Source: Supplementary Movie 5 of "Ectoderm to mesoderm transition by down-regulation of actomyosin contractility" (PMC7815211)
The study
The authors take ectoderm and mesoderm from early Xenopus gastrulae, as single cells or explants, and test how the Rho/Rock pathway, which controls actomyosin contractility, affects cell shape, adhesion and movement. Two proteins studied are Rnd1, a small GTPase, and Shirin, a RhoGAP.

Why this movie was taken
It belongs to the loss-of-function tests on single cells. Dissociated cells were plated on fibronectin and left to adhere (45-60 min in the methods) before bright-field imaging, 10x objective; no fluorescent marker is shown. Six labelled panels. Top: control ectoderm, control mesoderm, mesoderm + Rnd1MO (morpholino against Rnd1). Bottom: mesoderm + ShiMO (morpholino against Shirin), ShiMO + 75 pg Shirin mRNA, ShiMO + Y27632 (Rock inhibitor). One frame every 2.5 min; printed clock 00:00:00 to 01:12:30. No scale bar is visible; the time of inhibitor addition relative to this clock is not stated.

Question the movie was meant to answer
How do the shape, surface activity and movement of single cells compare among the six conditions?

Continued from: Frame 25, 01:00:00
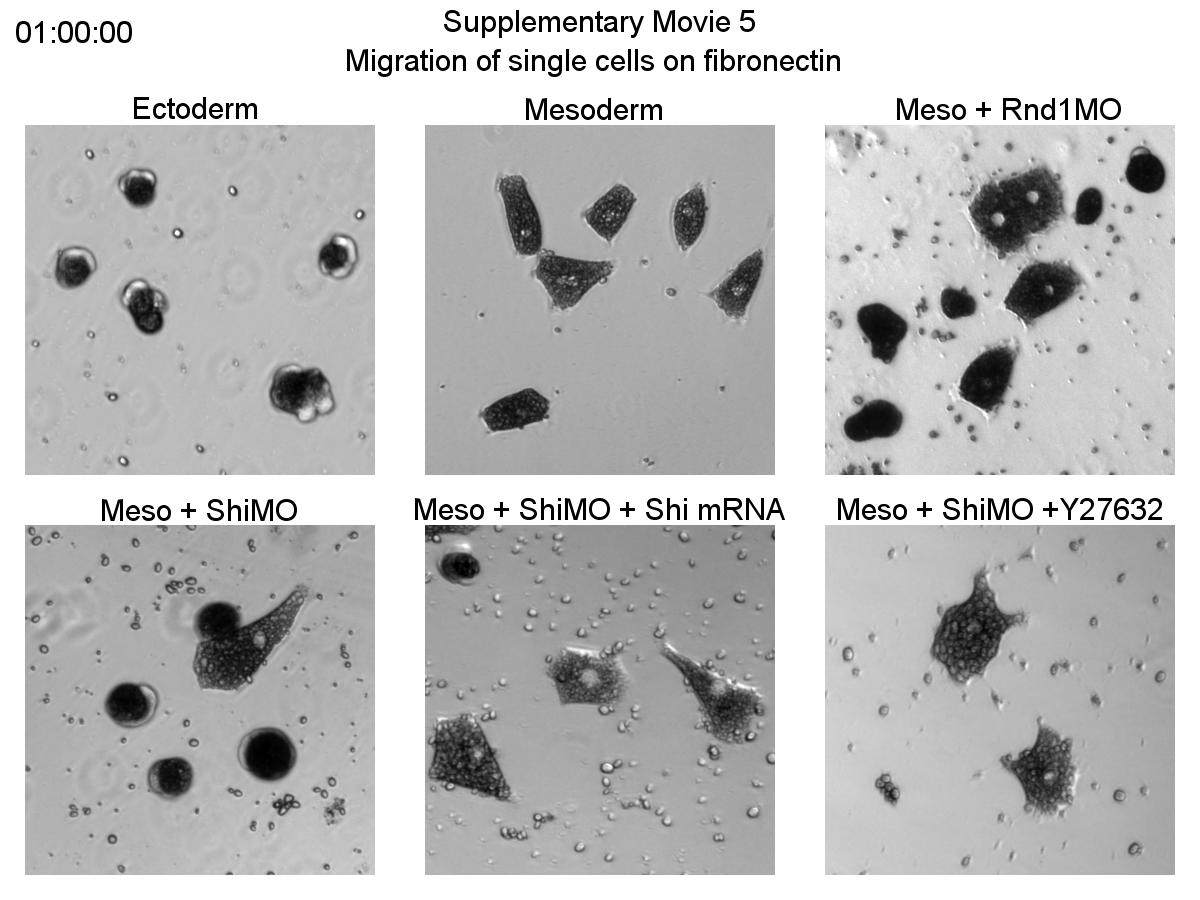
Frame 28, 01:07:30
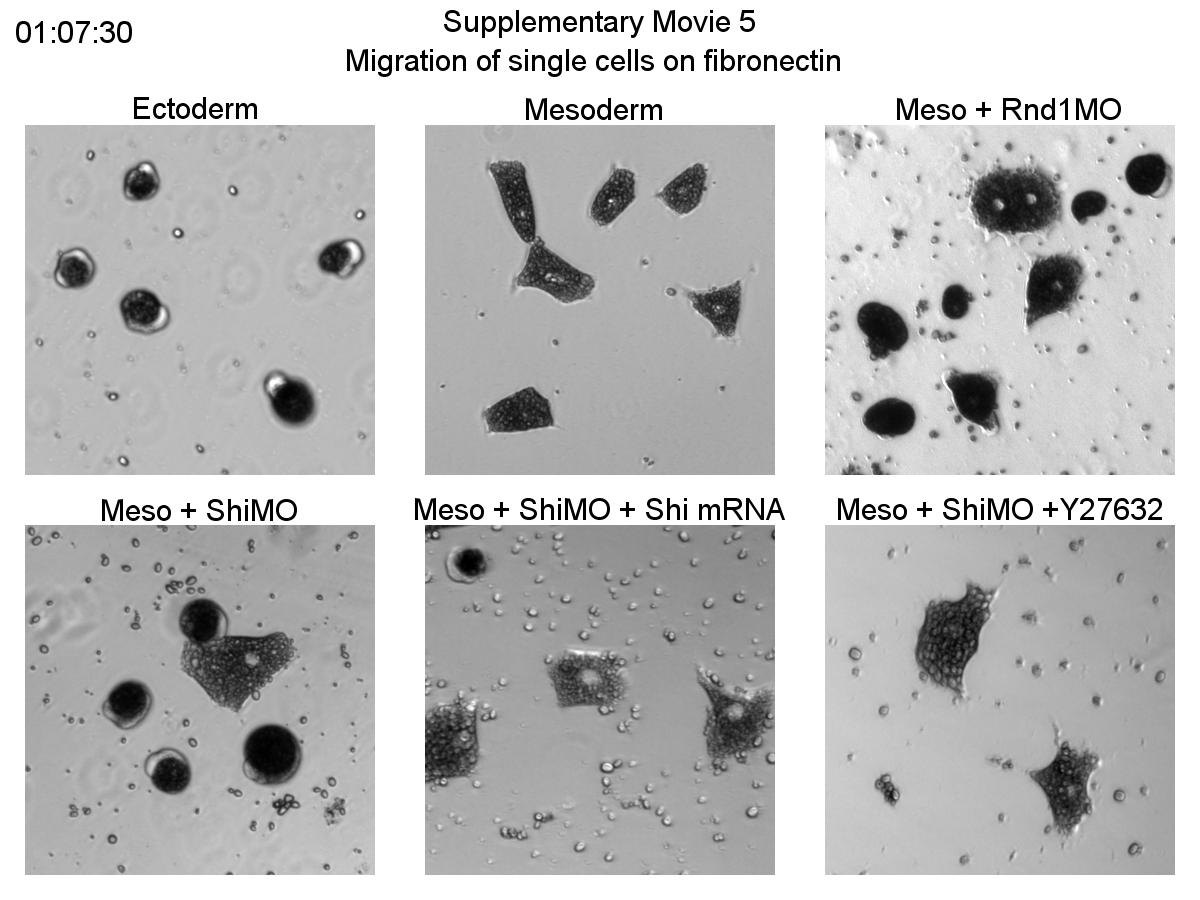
Spread cells again convert stored tension into rear release, but only some gain ground. The control mesoderm cell at the field's edge draws in its tail by 62.5 min, then forms a triangle with a ragged process toward the group, moving slightly inward, and the control pair is joined again by a narrow contact. The lower left Shirin mRNA cell withdraws its trailing corner by 65 min and crawls partly out of view. By contrast, the spread Shirin-depleted cell loses its long tail and broadens while its nucleus moves only about a quarter of a cell diameter, so release there mainly resets shape.

The upper Y27632 cell detaches its stretched side process by 62.5 min, leaving a remnant where the tip had been fixed, and moves on; another corner stays tethered by a strand to its older trail. Rock-inhibited cells can still detach, though not at every site at once.

One spread Rnd1-depleted cell pulls in and thickens, then extends a short point at the opposite end, while loosely attached cells keep cycling through lobes. The largest ectoderm cell goes from a cluster of blebs to one large bleb by 65 min, which sits at another site by 67.5 min, probably as most of its cortex re-forms and pressure escapes through one weak site. It also blurs and looks more compact, so it has probably risen off the substrate and smaller blebs could be missed. Round Shirin-depleted cells bleb in place.

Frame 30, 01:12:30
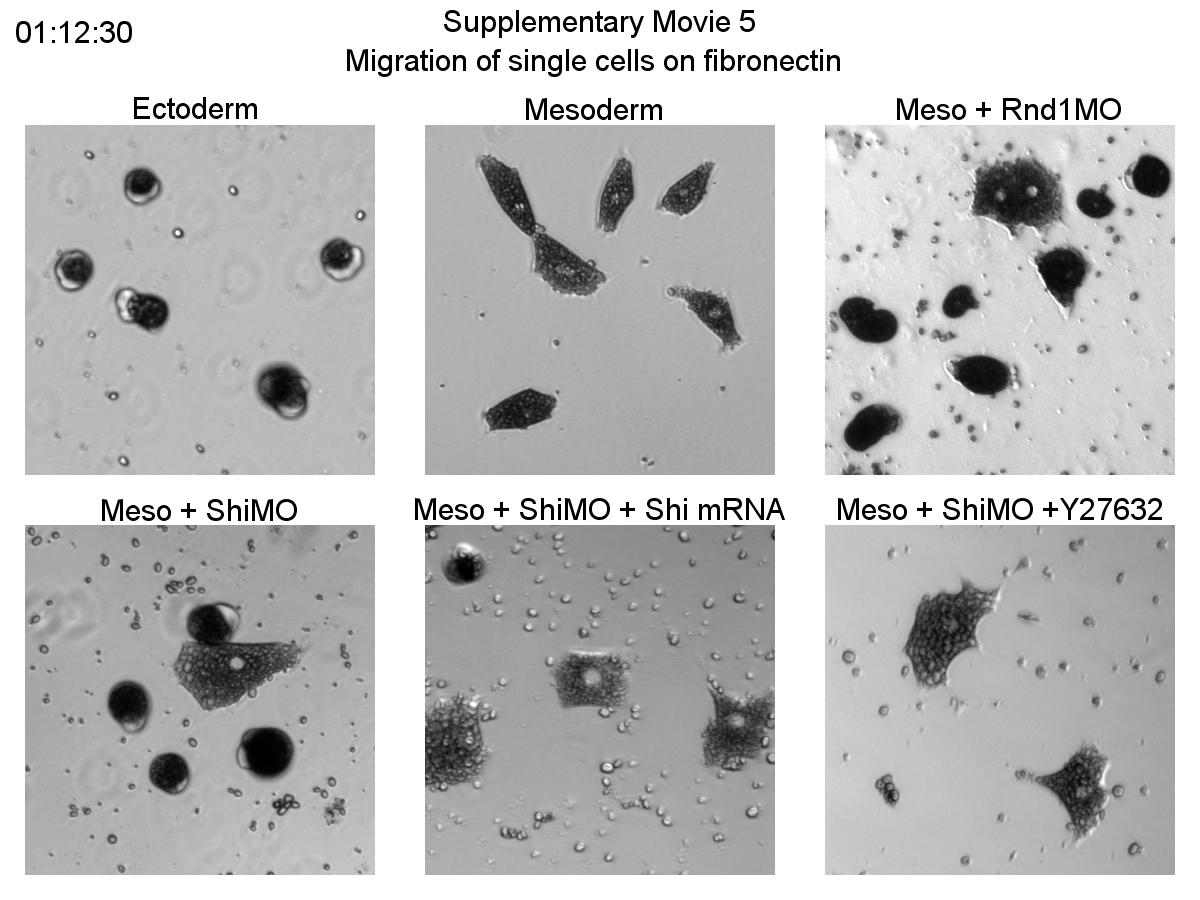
By the end, grip on fibronectin still separates cells that shape themselves by spreading from those that deform in place. Control mesoderm elongates: the triangular cell narrows to a spindle by 70 min, two upper cells lengthen, and the touching pair draws out along a shared axis.

Without Rnd1, a spread cell pulls in its points and becomes oval by 70 min, while two neighbours, pressed or overlapped into one outline with two pale nuclei, keep their grip behind a scalloped lower edge. Loose neighbours still swap lobes, suggesting unstable rather than absent adhesion.

Shirin-depleted round cells bleb in place as their spread companion sharpens one end. With Shirin mRNA, the left cell stalls at the field's edge, edging back by less than a tenth of its diameter, while the round cell briefly turns multilobed. The largest ectoderm cell, still blurred, shows its clear bleb on the opposite side by 70 min, so blebbing continues.

Under Y27632, each cell is drawn out into a taper that points at material it left earlier, with the tip held while the body moves or its flank pulls in. Blebless spreading supports excess Rock activity as the cause of rounding, though only two cells are shown.

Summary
Gastrula cells on fibronectin balance Rho/Rock-driven cortical tension against integrin grip. High tension rounds a cell and pushes out blebs, while a restrained cortex lets it spread and pull itself forward. From 0 to 72.5 min, ectoderm cells bleb almost in place, with occasional yolk-filled lobes. Control mesoderm cells stay spread, alternating between extension and rear release; one advances with a fanned front while its tail retracts stepwise from 40 to 50 min, then returns inward, and two neighbours part and rejoin twice. Without Shirin, four of five cells stay round and bleb, while one spreads and changes shape with little travel. Without Rnd1, some cells keep their grip and others cycle through lobes, especially after 30 min. With Shirin mRNA, one round cell flattens from about 27.5 min, carrying a bleb until about 47.5 min, and two spread cells crawl, but one round cell never spreads. Under Y27632, both cells spread without obvious blebs, release their tails, sometimes leaving fragments, and travel. These contrasts fit Shirin and Rnd1 restraining contractility in mesoderm, although the movie does not measure Rho activity.

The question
The movie answers partly: clearly for the shapes of the cells shown, less securely for movement. Ectoderm and most Shirin-depleted cells are round, blebbing and nearly stationary (compare 0, 40 and 72.5 min); net displacement is at most 0.3 of a cell diameter in ectoderm and about 0.1 in the three isolated round Shirin-depleted cells. Control mesoderm is spread, with often reversing movement, 0.2 to 1.5 diameters net. Rnd1 loss gives a mixture of spread cells, most shifting about 0.3 diameter net and one about a full diameter, and lobed cells (40 and 60 min). Shirin mRNA restores spreading in three of four cells and movement of about one diameter or more in two (0, 40 and 60 min). Y27632 cells are flat and move 1.5 and 2.3 diameters (0 versus 72.5 min). Small cell numbers, no scale bar and cells crossing the field edge prevent firm ranking of speeds. Control mesoderm with Y27632 is missing. Frames 2.5 min apart cannot follow single blebs, which in other cells last only 1-2 min or so [PMC4632591].

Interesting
Two neighbouring Rnd1-depleted cells touch by 20 min, press broadly together from 32.5 min and share one outline with two nuclei at 60 and 72.5 min. They are probably tightly apposed or overlapping; fusion is less likely. I am fairly sure of their origin but not of the boundary. Rnd1 mediates loss of cell-cell adhesion driven by FLRT3 and Unc5B in Xenopus embryos [PMC2683942], so its depletion could also favour such contact. Membrane labelling and cadherin imaging would test it.

The Y27632 cells differ from control mesoderm more in direction than in distance crawled. Control cells cover 2.6 to 4.2 diameters of path and the Y27632 cells 2.0 and 3.2, but net displacement is about 0.7 of the path under Y27632 and only 0.05 to 0.4 in controls. Low Rock activity may make front and rear more lasting once Shirin is absent. Confidence is low with two cells, and shape changes inflate centroid paths; blind nuclear tracking with matched Rock-inhibited controls would test it.

Clear blebs dominate in round Shirin-depleted cells, whereas several loose Rnd1-depleted cells form yolk-filled lobes, although two of the larger ones also carry clear blebs. Shirin may mainly limit local cortical pressure, and Rnd1 may keep contraction even or support adhesion. The difference is visible, but the mechanism is a guess and batch or dose could contribute. Imaging myosin, cortical actin and active Rho across morpholino doses, with Rnd1 rescue, would distinguish these.

